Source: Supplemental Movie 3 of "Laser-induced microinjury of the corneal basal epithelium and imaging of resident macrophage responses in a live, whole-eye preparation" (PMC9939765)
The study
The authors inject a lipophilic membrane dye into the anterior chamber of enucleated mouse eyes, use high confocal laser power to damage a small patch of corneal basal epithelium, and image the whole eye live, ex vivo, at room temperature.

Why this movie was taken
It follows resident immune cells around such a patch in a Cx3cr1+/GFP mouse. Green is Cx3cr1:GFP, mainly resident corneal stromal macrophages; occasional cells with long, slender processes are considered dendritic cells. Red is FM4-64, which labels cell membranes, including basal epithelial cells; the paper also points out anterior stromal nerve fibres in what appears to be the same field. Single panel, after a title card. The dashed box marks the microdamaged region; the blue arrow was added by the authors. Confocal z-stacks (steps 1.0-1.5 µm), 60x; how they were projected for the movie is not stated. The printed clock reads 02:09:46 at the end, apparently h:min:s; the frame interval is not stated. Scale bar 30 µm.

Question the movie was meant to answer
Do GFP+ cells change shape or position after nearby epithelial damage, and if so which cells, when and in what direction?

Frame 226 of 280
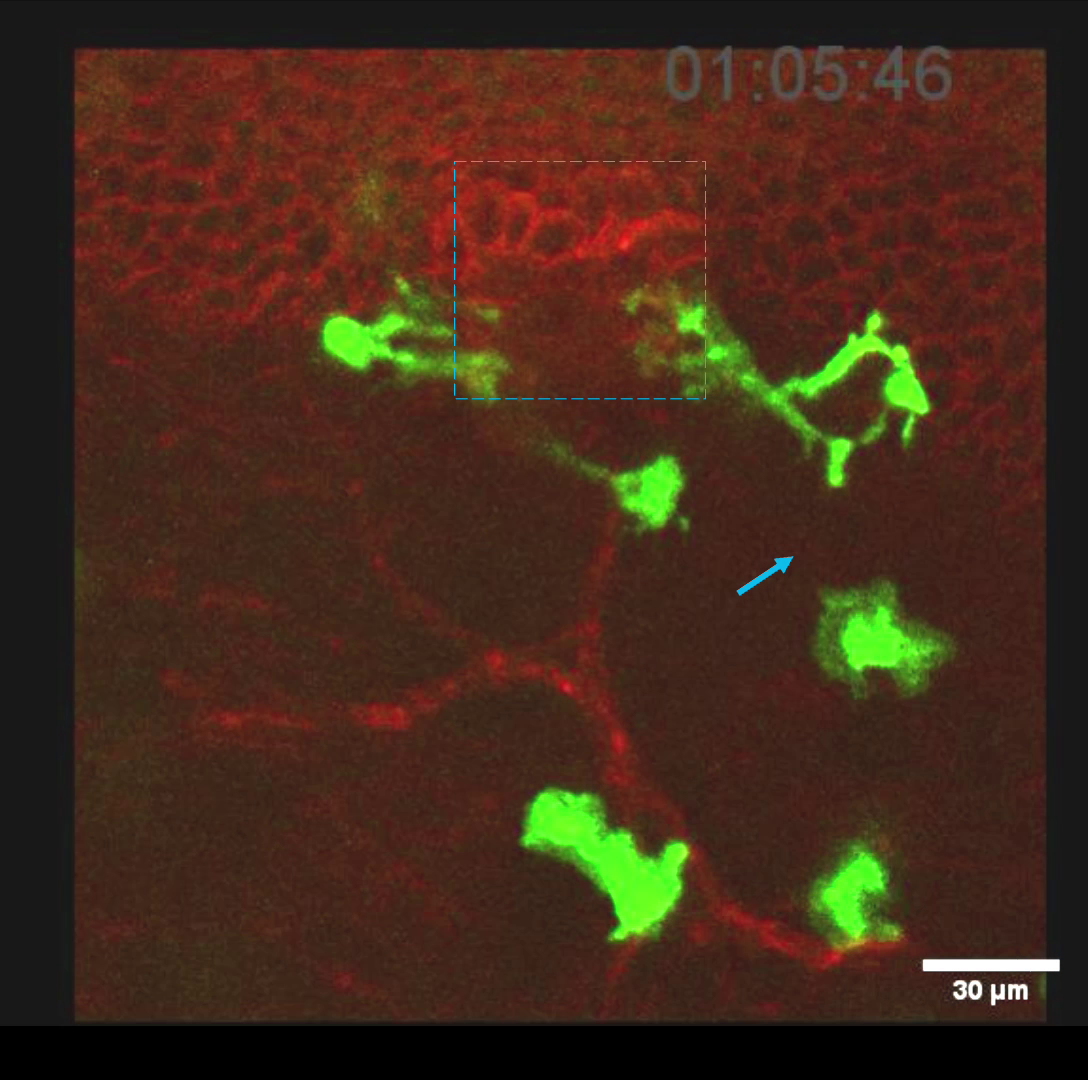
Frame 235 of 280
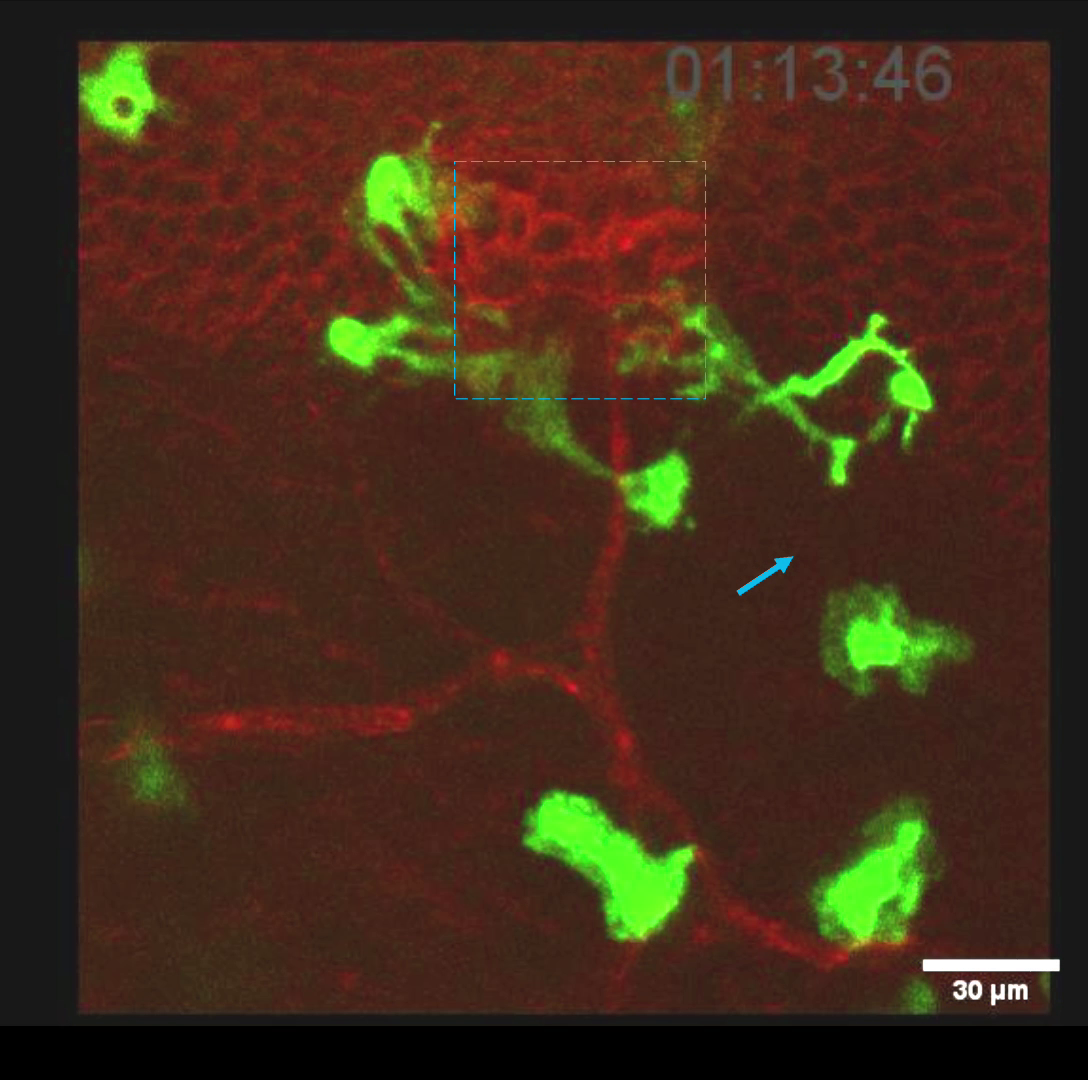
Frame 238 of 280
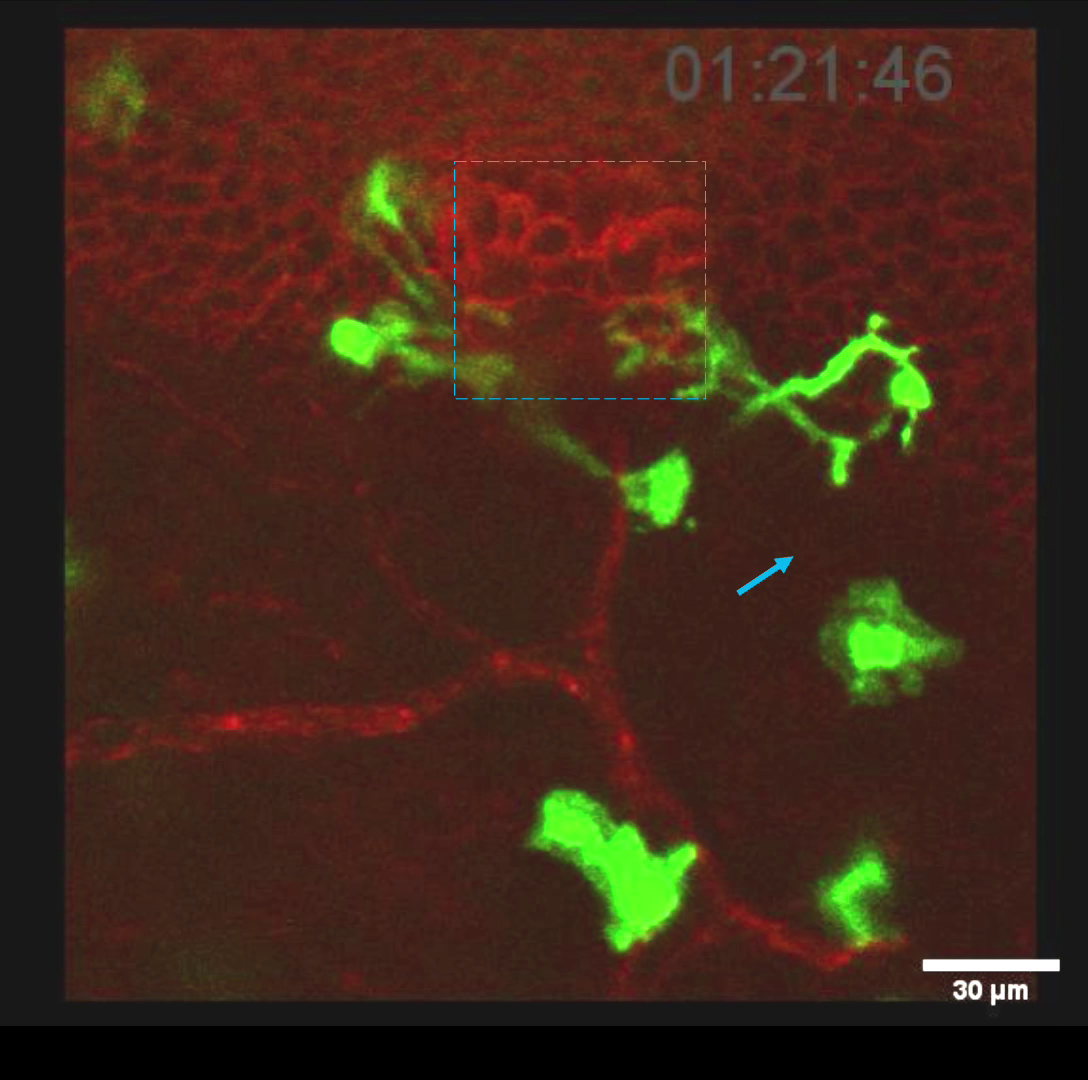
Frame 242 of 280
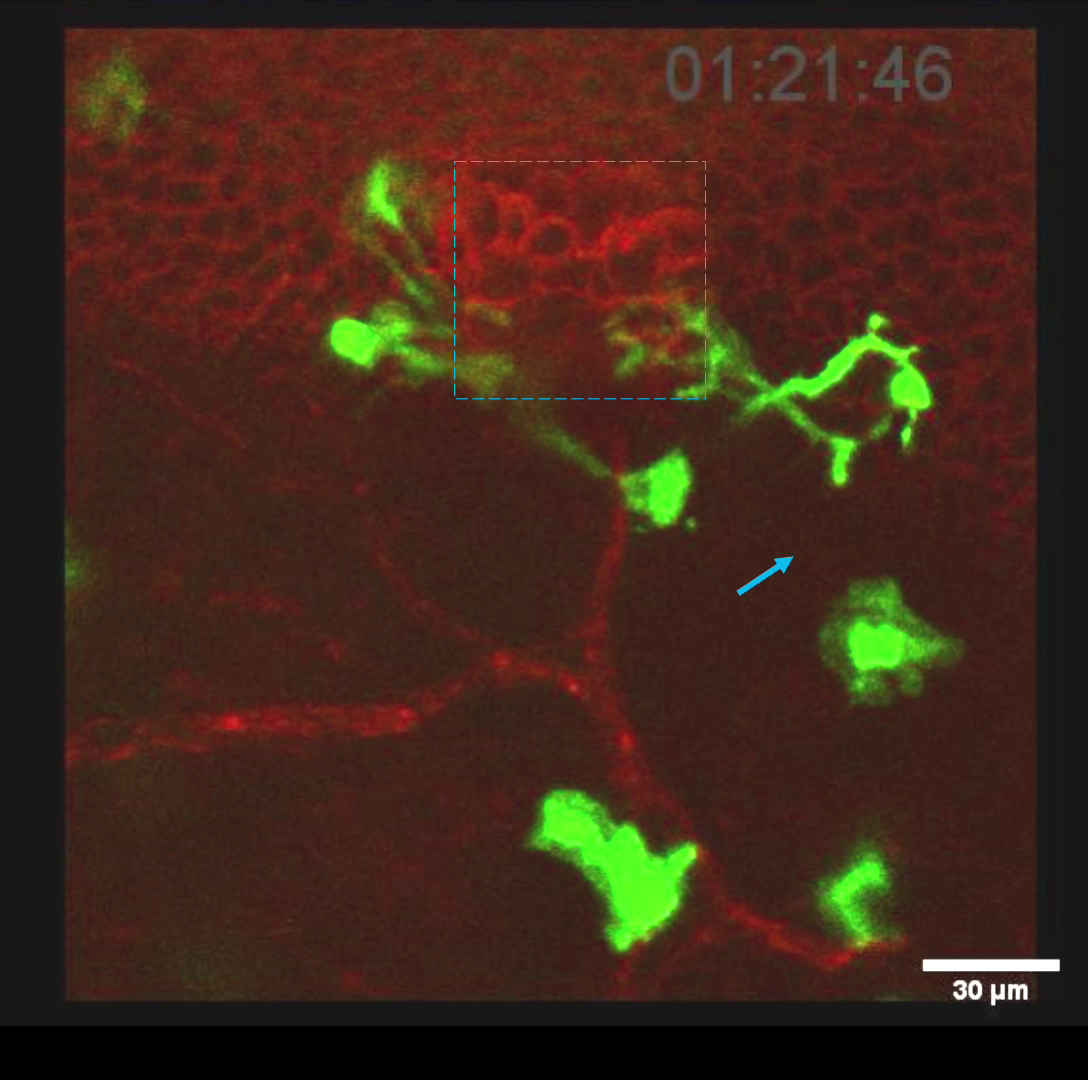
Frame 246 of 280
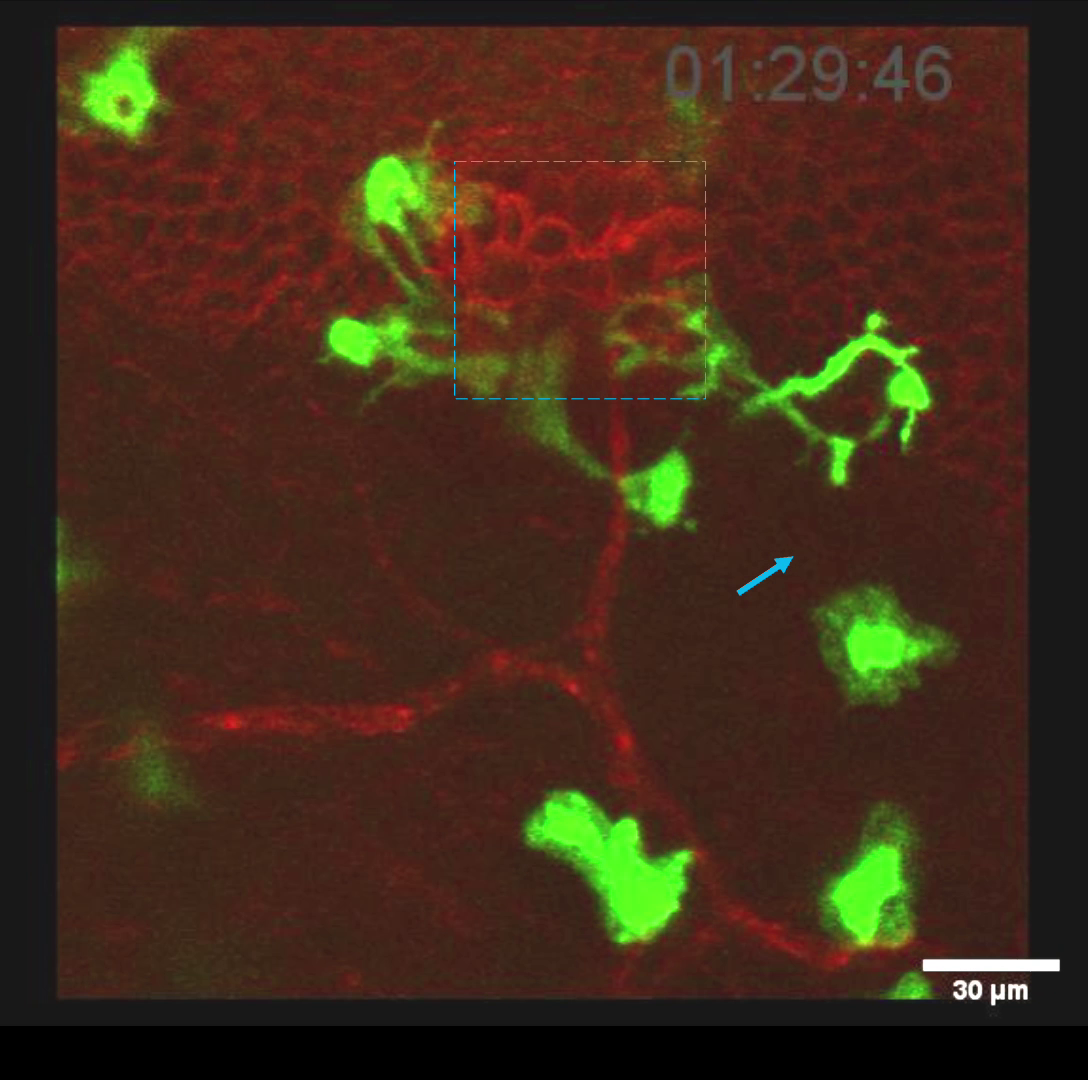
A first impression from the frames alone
The right-hand macrophage turns its front into rings that seem to enclose FM4-64-positive material. Frames: a blunt two-lobed front (frame 183) becomes curved strands that close into one or more loops by about 66-82 min. The loops persist and remodel to 130 min. Their openings look roughly the width of one to two basal cells, and some contain FM4-64 signal. Ordinary probing would favour open-ended tips. Inference: the processes may thread along borders of damaged basal cells, corral them, or form large phagocytic or macropinocytic cups. Overlap in projection can also produce loops, so neither contact nor uptake is shown.

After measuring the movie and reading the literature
Corneal macrophage tip becomes looped inside the wound
In one macrophage in one laser-injured mouse cornea, the tip changed from separate fingers to one or two lasting, cell-sized loops about 80 minutes after injury, but the movie cannot show whether the loops surround or eat damaged cells.

The tests that would prove enclosure cannot be run: there is no z-stack or side view of this cell and no uptake marker. The numerical comparison with other movies returned nothing. What follows concerns one macrophage front in one cornea.

Resident macrophages reach towards small wounds and may wall them off or eat debris. The first reader saw this tip become rings around dye-positive material. The rings exist. The interval contains nine distinct images, eight minutes apart. Open fingers at 42-58 minutes become a mesh; openings are deep in 7 of 7 images from 82 minutes. Smaller clefts were nearly as deep earlier, so the change is gradual. Video 4, another plane of the same experiment, shows the openings in 6 of 6 images from 90 minutes, but not convincingly at 66-82 minutes. That lag means a shift of focus may contribute to the apparent onset.

The object is also two cells. The paper marks a macrophage overlapping a dendritic cell, and dendritic spurs lie beside the lower right wall in Video 4. A ring closed by the macrophage alone is not shown.

Enclosure of damaged cells is uncertain. Openings of about 19-50 square micrometres, or 84-118 when merged, overlap the size of basal cells (median 48, n=25), but loosely. After removing the leak of green into red, strands match red outlines no better than shifted copies in 8 of 8 images from 74 minutes. Some match survives at 42 and 66 minutes, when the front was fingers or just changing. The lower opening holds extra red in 4 of 4 images where it is separate, but merged openings show none in 5 of 5. Nothing is seen to shut or move inward. The paper's electron micrographs, from other corneas, show an intact basement membrane, so the tip may lie below the epithelium.

I favour continued spreading into a mesh, with its cause untested. In the one independent damage movie the tip looks beaded, not looped.

Figure 6 includes this cell at 73 minutes, but the text says no further shape change follows 30-40 minutes. Here the tip moves about 13-14 micrometres after 42 minutes in both planes, with some measurement noise. This is an exception in one cell, not a rule for corneal macrophages. Microglial cups around laser-killed neurons and Langerhans-cell engulfment of damaged keratinocytes are published, and the source itself proposes cloaking. What is left as new is a late, looped front in a single corneal macrophage.

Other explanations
1. Focus or tissue shift brings an already looped part into view: about 25%. For: other cells dim together at focus jumps (66, 82, 114, 130 min), and loops become clear in Video 4 one image later than in movie 3. Against: loops stay through jumps in both directions. Deciding test: original z-stacks, not available. 
2. Overlap of two cells closes part of the ring: about 35% for the lower right wall. For: the paper marks a macrophage over a dendritic cell, and Video 4 shows dendritic spurs beside the loop. Against: left, upper and middle strands lie beyond those spurs. 
3. FM4-64 bleed drawing false rings in green: under 5%; bright red outlines in the upper box give only faint green. 
4. Phagocytic or macropinocytic cups: under 10%. No loop is seen to shut or move inward over 48 min; a membrane reporter and uptake marker would be needed. 
5. Ordinary ruffling: about 10%. Baseline semicircles are about 5 um and cycle in 2-3 min; these are larger and present in successive images, but 8-min sampling cannot exclude turnover.

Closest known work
Nearest opened: PMC9939765 (source; same cell and extension). Left as new: late looping and tip advance in this one cell. 
PMC4553390 (opened, passages): zebrafish microglia extend processes to UV-ablated neurons and form cups about 10 um across, with uptake in 20-30 min. Same: laser damage, resident phagocyte, enclosing tip. Differs: 3D rendering and ingestion, neither available here. 
PMC12516128 (opened, passages): zebrafish Langerhans cells engulf laser-damaged keratinocytes. Same: damaged epithelium. Differs: true engulfment by motile intraepidermal cells. 
PMC7262594 (not opened, abstract): two modes of macrophage engulfment in Drosophila. 
Uderhardt 2019, macrophage cloaking of microlesions: not opened; known through the source's Discussion.

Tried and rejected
Threshold hole count: threshold-dependent. Raw red/green correlation (0.2-0.4): from 74 min explained by colour leak; partly survives at 42 and 66 min. Red is unreliable where green is bright because of compression. Numerical loop test on Videos 1, 2 and 5: no output. Searches for corneal loops and cloaking found no direct report, which does not prove absence.

